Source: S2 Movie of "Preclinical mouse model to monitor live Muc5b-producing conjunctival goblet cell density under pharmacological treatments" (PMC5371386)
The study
The authors made a knock-in mouse in which the gel-forming mucin Muc5b is fused to GFP, and test whether goblet cells of the eye conjunctiva can be followed in living mice, in a dry eye model and under treatment.

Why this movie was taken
It compares the conjunctiva of heterozygous Muc5b-GFP mice given PBS (top panel, control) or benzalkonium chloride, BAK (bottom panel), a preservative used to induce the dry eye model. In the matching experiment, one eye received BAK and the other PBS twice a day for 10 days, followed by 4 days without treatment; the caption does not repeat this schedule. Anaesthetised mice were imaged by probe-based confocal laser endomicroscopy. Green is Muc5b-GFP; spots mark single goblet cells or clusters, but hairs and debris can autofluoresce. The probe is swept by hand under the eyelid, so the field changes through the movie; a full round of the eye took 25 s. Frame interval is not given. Scale bar 100 µm.

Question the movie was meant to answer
Does the number or brightness of Muc5b-GFP spots in the living conjunctiva differ between PBS and BAK eyes?

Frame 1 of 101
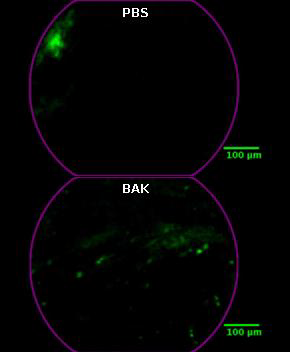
Goblet cells in the conjunctival epithelium make gel-forming mucins, pack them into apical granules and release them by exocytosis, largely under nerve control. The released mucin hydrates and helps the tear film wet the eye and trap debris. Rodent conjunctival goblet cells are known to make Muc5b [PMC8508887]. In these heterozygous mice one Muc5b allele carries GFP, so signal reports stored tagged mucin, and perhaps some just secreted. A cell can therefore dim by discharging its granules, by making less Muc5b, or by dying. BAK, a cationic detergent, damages surface membranes and destabilises tears; in other mouse studies it lowers goblet cell numbers in a dose-dependent way [PMC5372525], and this comparison asks whether that loss can be seen in vivo.

At this moment, the PBS conjunctiva shows one bright Muc5b-GFP patch somewhat over 100 µm across at the field's edge, with a fainter patch nearby and almost no signal elsewhere. No cell outlines show within it, so secreted mucus or out-of-focus goblet cells are as likely as a merged cluster. The BAK conjunctiva shows scattered spots around 10–20 µm wide, compatible with single goblet cells or small groups that still hold mucin, beside a dim, streaky band that could be out-of-focus cells, mucus or autofluorescence. BAK has more spots here but PBS has the brightest patch. Because goblet cells are unevenly distributed and the probe samples one small area, this does not yet establish a treatment effect.

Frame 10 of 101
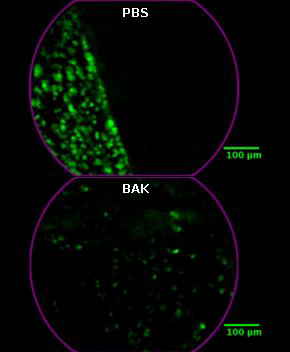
The PBS conjunctiva now shows a goblet-cell-rich epithelium: about a hundred Muc5b-GFP spots, mostly about 10–25 µm wide, are packed into roughly a third of the field. These are single cells or small clusters with substantial mucin stores. They enter together as a sheet, already bright, so the probe has reached them; the cells have not newly made mucin. The sheet ends abruptly along a brighter rim, perhaps a tissue fold where cells overlap in depth. The dark side could be goblet-cell-free epithelium or tissue outside the focal plane. The first patch never resolves into cells. While the sheet slides more than 150 µm beneath it in two frames, the patch creeps only about 20 µm before leaving view, so mucus clinging to the probe or surface now fits better than goblet cells within the same epithelium.

The BAK conjunctiva shows about twice as many spots as at first, nearly as many as PBS, but spread over most of the field and mostly smaller and dimmer. The richest PBS area is therefore about twice as dense as the richest BAK area. Many BAK spots keep their spacing while drifting together, as tissue-anchored cells would. The contrast fits goblet cell loss or smaller mucin stores after BAK, but unmatched regions could also produce it.

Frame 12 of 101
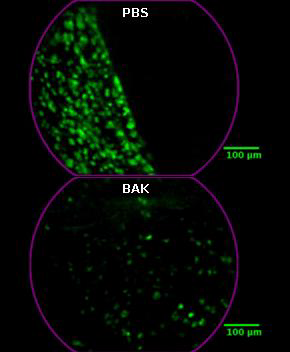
The PBS conjunctiva keeps the same dense goblet cell population as more of it slides under the probe; neighbouring cells shift together, so the wider Muc5b-GFP area reflects newly sampled epithelium rather than new mucin. Bright cells on the rim stay there as the sheet moves, so the border travels with the tissue. This favours an anatomical edge, such as a fold or lid margin, over a limit set only by the probe's focus. It also means the dark side should not be counted as depleted epithelium.

The BAK conjunctiva also drifts as a unit, and a loose group of brighter cells comes into view. Some goblet cells there therefore still hold substantial mucin stores, and their patchiness argues against uniform dimming. Gaps between spots remain much wider than in the PBS sheet, consistent with fewer mucin-filled cells after BAK, though regional differences could still explain this. The hazy band moves with nearby spots, suggesting tissue-attached material such as out-of-focus cells or adherent mucus.

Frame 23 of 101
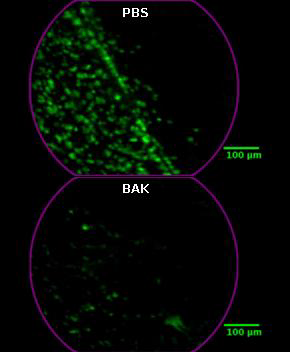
The PBS goblet cell population extends past its bright rim: Muc5b-GFP cells now lie scattered on the formerly dark side, while the rim narrows to a broken line with cells on both sides. The rim is therefore probably a crease where the epithelium bends and stacks cells in depth, making the lid margin I suggested less likely. The cells beyond it are sparse, either because density falls there or because only part of that surface reaches the focal plane. Dense, mucin-filled cells persist elsewhere.

The BAK conjunctiva first brought more goblet cells into view, then gave way to a dimmer, sparser region with one side nearly empty. The brighter group slid across with its spacing kept, so this is a change of place or focus, not mucin discharge. Such variation within one eye limits single-field comparisons, although even its richest view stayed well below PBS density. A frayed patch about 50 µm wide is probably mucus or debris and should not be counted as a cell.

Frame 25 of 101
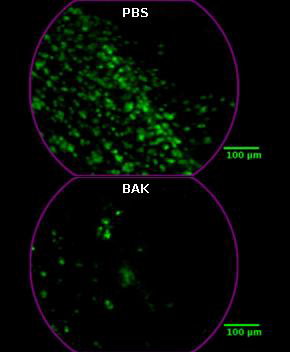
The PBS conjunctiva is still showing a continuous, mucin-rich goblet cell population. Its thin bright rim slides largely out of view with the sheet, and the stretch replacing it is a broad band of distinct Muc5b-GFP cells, with more scattered cells beyond. The crease probably flattens along its length, so cells that overlapped in depth can be separated. Larger spots, about 30–40 µm, enter with this stretch and are probably goblet cell clusters. The wider positive area is newly sampled tissue, not new mucin.

The BAK conjunctiva brings in a tight group of at least four bright goblet cells or subclusters, which then crosses the field largely intact. Some approach the brightness of PBS cells, so at least some remaining cells hold large mucin stores. With wide gaps around them, this fits fewer filled cells better than uniform dimming. The frayed patch, if the same object, shifts well over 100 µm relative to this group, which favours loose mucus or debris.

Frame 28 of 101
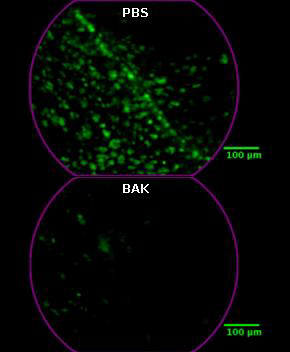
The PBS conjunctiva seems to be creasing further under the probe. Individual Muc5b-GFP cells can be followed as the sheet slides, and the broad band of separate goblet cells gathers into a thin, nearly straight line along the same stretch of tissue, with filled cells on both sides. I read the band earlier as a flattened part of the crease; it is better seen as soft mucosa whose fold sharpens and relaxes, probably with probe pressure or stretch. The line therefore reflects overlapping cells, not secreted mucin, and could hide cells from a count.

In the BAK conjunctiva, the bright goblet cell group slides out of view and only sparse, faint cells follow. A cell pair that stays in view dims together with the frayed patch, pointing to poorer focus or probe contact rather than mucin discharge. The pair travels about 250 µm and the patch only about 100 µm, strengthening the case for loose mucus or debris.

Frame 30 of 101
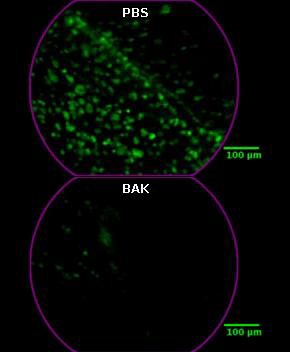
The PBS conjunctiva keeps a dense, mucin-filled goblet cell population while its fold appears to gather tissue. A large ring-shaped Muc5b-GFP cluster, probably several cells around a dim centre, keeps its form while travelling nearly 200 µm with its neighbours, mostly along the crease. The clump beyond the crease, if it is the same one throughout, moves differently and ends roughly 50 µm closer to that line, mainly late in the interval. This supports soft mucosa buckling or sliding under the probe, and the longer, hazier crease is better explained by overlapping goblet cells than by secretion.

The BAK conjunctiva still carries sparse, faint goblet cells. A small row shifts over 100 µm with its spacing kept, which argues for anchored cells. The frayed patch moves only about a fifth as far, more like mucus or debris clinging to the probe. Much of the field is now empty, but poor contact or focus could explain that as well as goblet cell loss.

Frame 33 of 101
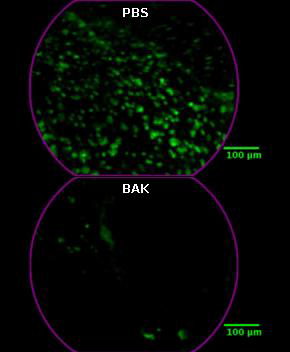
The PBS conjunctiva's fold opens, revealing goblet cells that its overlap probably hid. The crease first splits into diverging strands, then breaks into separate Muc5b-GFP cells, leaving a hazy remnant at one end. This supports a soft fold that relaxes as the probe moves. The many cells now visible across it, already filled, mean better access to stored mucin rather than new synthesis, and the line's disappearance need not be discharge. Cells look briefly stretched sideways midway, likely scan distortion during fast movement.

In the BAK conjunctiva, sparse goblet cells slide about 80 µm as a group, while the frayed patch barely moves and draws out, as mucus or debris held against the probe would. Two bright bodies about 30 µm wide, one curved, enter from the field's edge and move at nearly the same rate as those cells. They are therefore probably tissue-anchored goblet cell clusters with substantial mucin. Detecting them beside nearly empty epithelium makes poor contact a weaker explanation for that emptiness, at least nearby, and favours patchy goblet cell loss or natural unevenness.

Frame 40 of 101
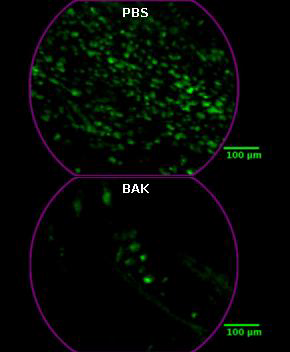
The PBS conjunctiva remains a dense, mucin-filled goblet cell epithelium. Its Muc5b-GFP cells barely shift at first, then slide together late in the interval, bringing in linear strands and a sparser margin. The strands resemble a second soft crease, so the new gaps probably reflect tissue shape or focus rather than mucin discharge. The cells' late sideways stretching is likely scan distortion during fast sliding.

The BAK conjunctiva shows few goblet cells, yet a group of about half a dozen bright bodies, roughly 20–35 µm wide, appears after an abrupt jump in field. These cells or small clusters then drift mostly together, still filled, which supports patchy goblet cell loss or natural unevenness over uniform mucin depletion. A long faint line and a hazy streak hold nearly still while the group moves, suggesting mucus strands, a hair or a fold pinned by the probe. The frayed patch can no longer be identified securely: a body near its former place now drifts with the group and is probably tissue-anchored.

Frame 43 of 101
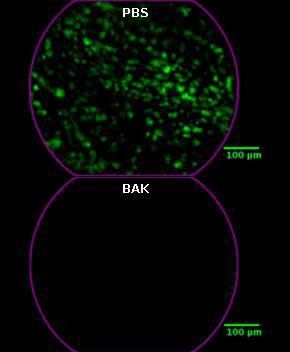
The PBS conjunctiva still holds the same dense, mucin-filled goblet cell population, now spread out enough to resolve individual cells better. Its Muc5b-GFP cells first slide about 100 µm, partly return and nearly settle. Cells that looked flattened sideways are briefly drawn out lengthwise near the sparse margin, then regain rounded outlines, while the gap between the brightest cell and the strands roughly doubles. Much of the earlier crowding was therefore probably scan compression during movement, perhaps with some tissue stretch, so that view would overstate density. The strands persist with nearby cells, supporting a soft fold.

The BAK conjunctiva's bright goblet cells slide together by about 100 µm, still filled, then only dim traces remain at the edge before the field goes almost black. This abrupt, field-wide loss of signal fits the probe leaving the group and reaching goblet-cell-free tissue, possibly cornea, or losing contact, rather than mucin discharge or cell death. The blank view should not count as BAK-induced depletion.

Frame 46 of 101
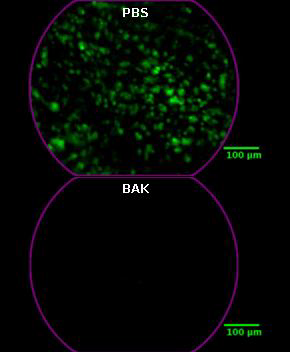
The PBS conjunctiva is deforming under the probe while its goblet cells keep their mucin. Recognisable Muc5b-GFP cells travel different distances: those beside the sparse margin move about 40 µm toward a large bright patch that hardly shifts, narrowing the gap by roughly a quarter. The strands between them shorten and blend into hazy cells. Meanwhile, two bright goblet cell groups elsewhere separate by nearly a fifth, mostly in the later part of the interval.

Such opposite changes at slow sliding speed fit soft mucosa bunching in one place and stretching in another, so real tissue strain deserves more weight than my last note gave it. The nearly stationary patch could be pinned tissue or mucus held by the probe. Local spot density can thus change without gain or loss of goblet cells.

The BAK field stays essentially blank, with even the edge traces gone. The probe probably remains off goblet-cell-bearing conjunctiva or out of contact, so this interval says nothing about depletion.

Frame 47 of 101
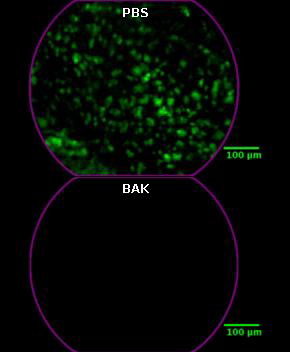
The PBS conjunctiva keeps deforming as its goblet cells slide about 25–50 µm, most of them still brightly filled with mucin. The tissue seems to bunch further around the large bright patch. That patch, if it is the same one, moves less than 10 µm, while a neighbouring filled cell comes closer, closing the gap from about 100 to 65 µm and blurring. Nearby cells merge into hazy bands, which fits mucosa piling against a pinned point and overlapping in depth. Their blur need not mean secretion.

Elsewhere, spacing between goblet cells grows by another 11% or so along one direction, making roughly 30% since the sheet was last nearly still, with hardly any change across it. Many cells look drawn out and slanted, so scanning moving tissue adds something, but sliding this slowly should distort the field by less than a tenth. Most of the growth is therefore probably real stretch of soft mucosa, which thins apparent goblet cell density without loss of any cell.

The BAK field remains blank and adds no evidence about goblet cell loss.

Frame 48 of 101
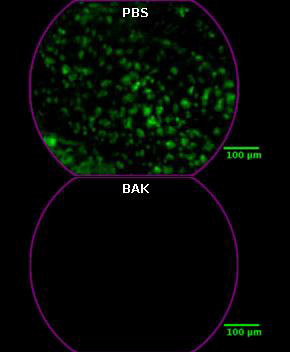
The PBS conjunctiva slides mostly as one sheet, and its goblet cells keep their mucin. Across most of the field, Muc5b-GFP cells move together by about 35–45 µm with little change in spacing or brightness, as cells anchored in one epithelium should. Spacing within the sheet grows by only another 3–5%, but it does not spring back: cells remain roughly a third farther apart along one direction than when the sheet was last nearly still. That is more than scanning at this speed should produce, so the mucosa is probably held stretched under the probe.

The exception is again the region around the large bright patch. The patch moves only about 15 µm, and the hazy zone beside it hardly shifts while cells slide toward it, roughly halving one cell's gap to its edge. The haze becomes denser and more even, which suggests mucosa piling up and overlapping in depth, although mucus trapped at the pinned point could look similar. Goblet cells in this zone cannot be counted reliably.

The BAK field stays blank, so it still says nothing about depletion.

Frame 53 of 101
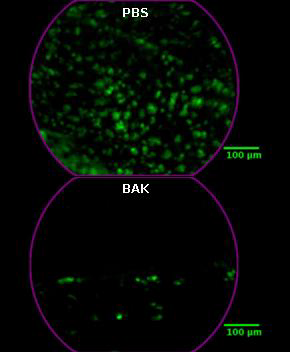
The BAK conjunctiva returns to view with a few goblet cells that still hold mucin. Muc5b-GFP spots enter from the field's edge after the blank stretch, already bright, then travel about 200 µm with their spacing largely kept, so they are anchored cells or small clusters rather than newly filled ones. Several lie in a row that moves with them, and the tissue beyond it stays dark. That points to a real border of the goblet-cell-bearing epithelium, perhaps toward the cornea, where goblet cells are normally absent, or a fold. Lost contact is now a weaker explanation for the blank views. Even behind the row, cells remain far sparser than in PBS, which fits depletion but could also be normal thinning near a border.

The PBS conjunctiva stays dense and mucin-filled. Its sheet nearly stops for several frames, yet its goblet cells stay about 30% farther apart along one direction than in the earlier still view. Scan distortion would vanish at rest, so the soft mucosa was really stretched. The cells then slide, moving about 80–95 µm in all, over half of it late. The hazy zone at the pinned patch barely moves until then and shifts less, so the piled-up tissue or trapped mucus probably partly releases.

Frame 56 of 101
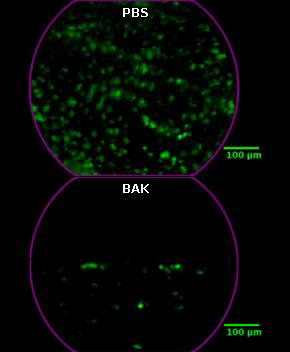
The PBS conjunctiva continues as a dense, mucin-filled goblet cell sheet across newly sampled tissue. Its Muc5b-GFP cells slide about 230 µm in uneven steps and keep their neighbours. The haze stays at the field's edge and gradually shrinks, while cells beside it move almost as fast as the rest without obvious crowding. I therefore now give tissue piled against a pinned point less weight; mucus held by the probe or a separate fold fits better. A chain of bright cells about 140 µm long arrives beside a small cell-poor gap, possibly another crease or natural patchiness.

The BAK conjunctiva's few filled goblet cells move together by about 70–80 µm. The straight row and the dark zone beyond it travel with them, supporting a real border. The brightest BAK cells match the brightest PBS cells in this view, so the cells that remain are not uniformly emptied. One bright body enters behind the group, over 200 µm from the row, yet the intervening epithelium is still sparse. Thinning confined to the immediate border is therefore a weaker explanation, and goblet cell depletion remains plausible, though regional differences are not excluded.

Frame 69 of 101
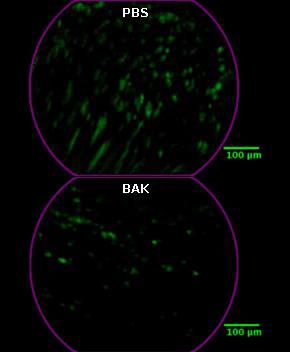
The PBS conjunctiva goes from crowded to sparse, most likely because the probe moves roughly 800 µm of tissue past it by about frame 66, not because goblet cells discharge. Midway, filled Muc5b-GFP cells form a dense band in which some look flattened sideways, so scan compression probably exaggerates that crowding. The cells then spread out and dim, and at the end many are drawn into parallel slanted streaks, up to about 100 µm long. Goblet cells are far shorter, and cells at the opposite side of the field stay rounded, so scanning during accelerating or rotating movement fits best. Local stretch or mucus threads could contribute. This view probably understates density.

The BAK conjunctiva slides roughly 700 µm, mostly parallel to the border, and slows late. Groups of filled goblet cells cross with their spacing kept. As the border drifts out of view, detectable spots about double, from roughly 25 to 50, nearly all of the new ones faint, while the few very bright bodies leave. Part of the field is still nearly empty. Density in this eye therefore varies with place, so position near the border explains some of the earlier sparseness. BAK still holds fewer than half as many spots as the thinned PBS view, so partial depletion remains plausible, and a naturally poor zone is not excluded.

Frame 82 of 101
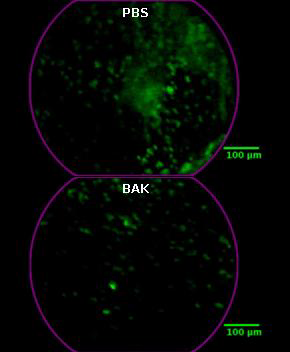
The PBS conjunctiva keeps many mucin-filled goblet cells as its epithelium slides on, and a Muc5b-GFP haze over 100 µm wide, without clear cell outlines, comes into view. The haze enters already bright and travels in the same direction as nearby cells, but it lags: late in the interval it covers roughly 130 µm while the cells cover about 220 µm. It is therefore not fixed to the same flat epithelium. Secreted mucin on the surface fits, as could goblet cells overlapping out of focus in a fold; no discharge is seen. Cells under it cannot be counted. The earlier streaks soon give way to rounded cells, which supports scan distortion and weakens mucus threads.

The BAK conjunctiva slides roughly 450–500 µm, slowly then faster, and brings in noticeably more goblet cells, up to about 80 spots, mostly small and faint with a few bright bodies. Groups keep their spacing, so these are cells in newly sampled tissue, not recovering mucin stores. One row of cells draws into a straight line about 150 µm long and then breaks back into separate cells while moving with its neighbours, much as the PBS crease did, so this mucosa probably folds too. Density clearly varies by region, and parts of this PBS field are just as sparse. Its richest areas still exceed BAK, so partial loss remains plausible.

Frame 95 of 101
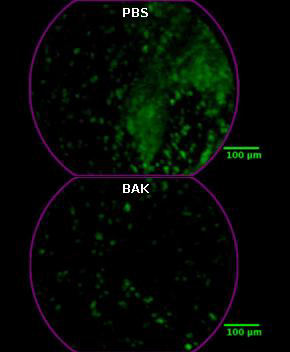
The PBS goblet cells slide past the Muc5b-GFP haze, still filled with mucin, so the haze is not simply part of the same flat epithelium. A bright cell beside it travels over 200 µm in the first half of the interval, while the haze's core shifts only about 60 µm early and then nearly stops. Its downstream edge lengthens into a tapered tail along the cells' path, as surface mucus dragged by the epithelium would, though a soft fold held by the probe could do the same. Filled cells also populate the previously bare side, again by arrival of tissue.

The BAK conjunctiva slides fast, about a millimetre over the later two thirds of the interval, and keeps bringing in new epithelium with scattered, filled goblet cells. Late on, one group drifts about 50 µm with its spacing kept, and the cells' rounder outlines suggest slower movement. BAK density now comes closer to the sparser PBS side but stays well below the PBS cell-rich areas, so partial goblet cell loss remains plausible but unproven.

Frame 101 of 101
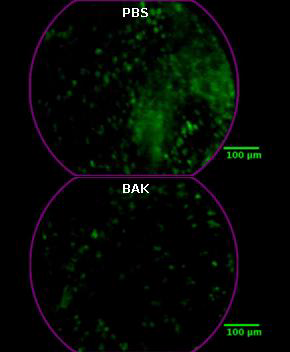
The PBS goblet cells keep sliding past the Muc5b-GFP haze, still filled, which strengthens surface mucus as its explanation. Cells on both sides of it travel nearly 200 µm, while its core shifts only about 15 µm before a late step of about 20 µm. Fine strands briefly appear within it and between its lobes, as mucus threads drawn out between tissue and probe might, though a fold held by the probe remains possible. The gap beneath it widens as filled cells move away, so the gap shows no discharge.

The BAK conjunctiva drifts more slowly. One bright goblet cell or small cluster can be followed for about 120 µm without obvious loss of stored mucin. A ragged body about 60 µm long appears late, turns, and moves against the nearby cells, so mucus or debris is likelier than a cell.

Overall, cell-rich PBS areas exceed any BAK area sampled, by about twofold in local density, consistent with partial goblet cell loss. But BAK cells remain substantial in places, and unmatched regions leave the treatment effect unproven by this movie.

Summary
Conjunctival goblet cells store gel-forming mucins in apical granules and release them to help hydrate and protect the eye surface. Here Muc5b-GFP reports mainly stored mucin. Times are frame numbers, as no interval is given.

The PBS epithelium comes into view by frame 10 as a dense sheet of already filled goblet cells and stays rich until about frame 64. A bright line within it sharpens and breaks into separate cells (frames 23–33), probably a soft fold. The sheet stretches by about 30% along one direction and stays stretched while nearly still (frames 43–52), so the probe really strains this tissue. Sparse areas follow by frame 69. A broad haze enters by frame 78 and lags behind the cells, probably surface mucus or a fold.

The BAK epithelium holds scattered goblet cells, some bright. It goes blank around frames 43–48, then shows a row of cells beside a dark zone (frames 53–56). More cells, mostly faint, appear from about frame 66.

Cells arrive filled and move together, so most changes reflect newly sampled tissue. I saw no clear mucin discharge, refilling or cell death.

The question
The movie answers partly. Muc5b-GFP spots are clearly fewer in the BAK views: a simple count finds a median of about 180 per PBS view and 60 per BAK view, blank views excluded. The richest BAK area (frame 16) is about half as dense as the richest PBS area (frame 11). Brightness is less clear. The typical BAK spot is about half as bright, yet the brightest match the brightest PBS spots (frames 25, 53–62). Focus, contact and display scaling may differ.

The blank BAK views should not count as depletion: the movie of untreated mice also shows dense, sparse and blank stretches in one heterozygous eye. Goblet cell density is known to differ between conjunctival zones in rats [PMC6820527] and across the mouse eyelid [PMC10755591]. By frame 101 BAK density approaches the sparser PBS side. Partial goblet cell loss is therefore plausible and fits other mouse work [PMC5372525], but regions are unmatched and each condition has one sweep, so a treatment effect is not proven.

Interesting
First, some BAK goblet cells remain as bright as any PBS cell amid sparse epithelium (frames 25, 53–62). BAK may remove or empty some cells while sparing others, though natural patchiness could look the same. A few round particles also glow in wild-type mice, so a lone bright spot may not be a cell. Confidence: moderate for patchiness, low for its cause. Mapping the same regions before and after BAK, then staining for Muc5ac, a goblet cell keratin and cell death, would separate lost cells from emptied ones.

Second, BAK goblet cells form a row beside a dark zone that moves with them (frames 53–56). An untreated homozygous eye shows a similar edge, but with dense cells right up to it, so the edge itself need not be damage while the thin population behind it may be. Confidence: moderate for a real tissue edge, low for whether it is the conjunctiva–cornea border or a fold. Wholemounts stained for corneal keratin 12 and conjunctival keratin 13 (markers shown in human eyes [PMC3130726]), with PBS eyes compared, would tell.

Third, goblet cells slide past the PBS haze, which develops a tail and strands (frames 78–101). Similar haze appears in untreated GFP mice but was not seen in the wild-type views I compared, so it probably carries Muc5b-GFP and may be secreted gel. Confidence: moderate. Gentle rinsing should remove mucus but not a fold; depth imaging could check this.

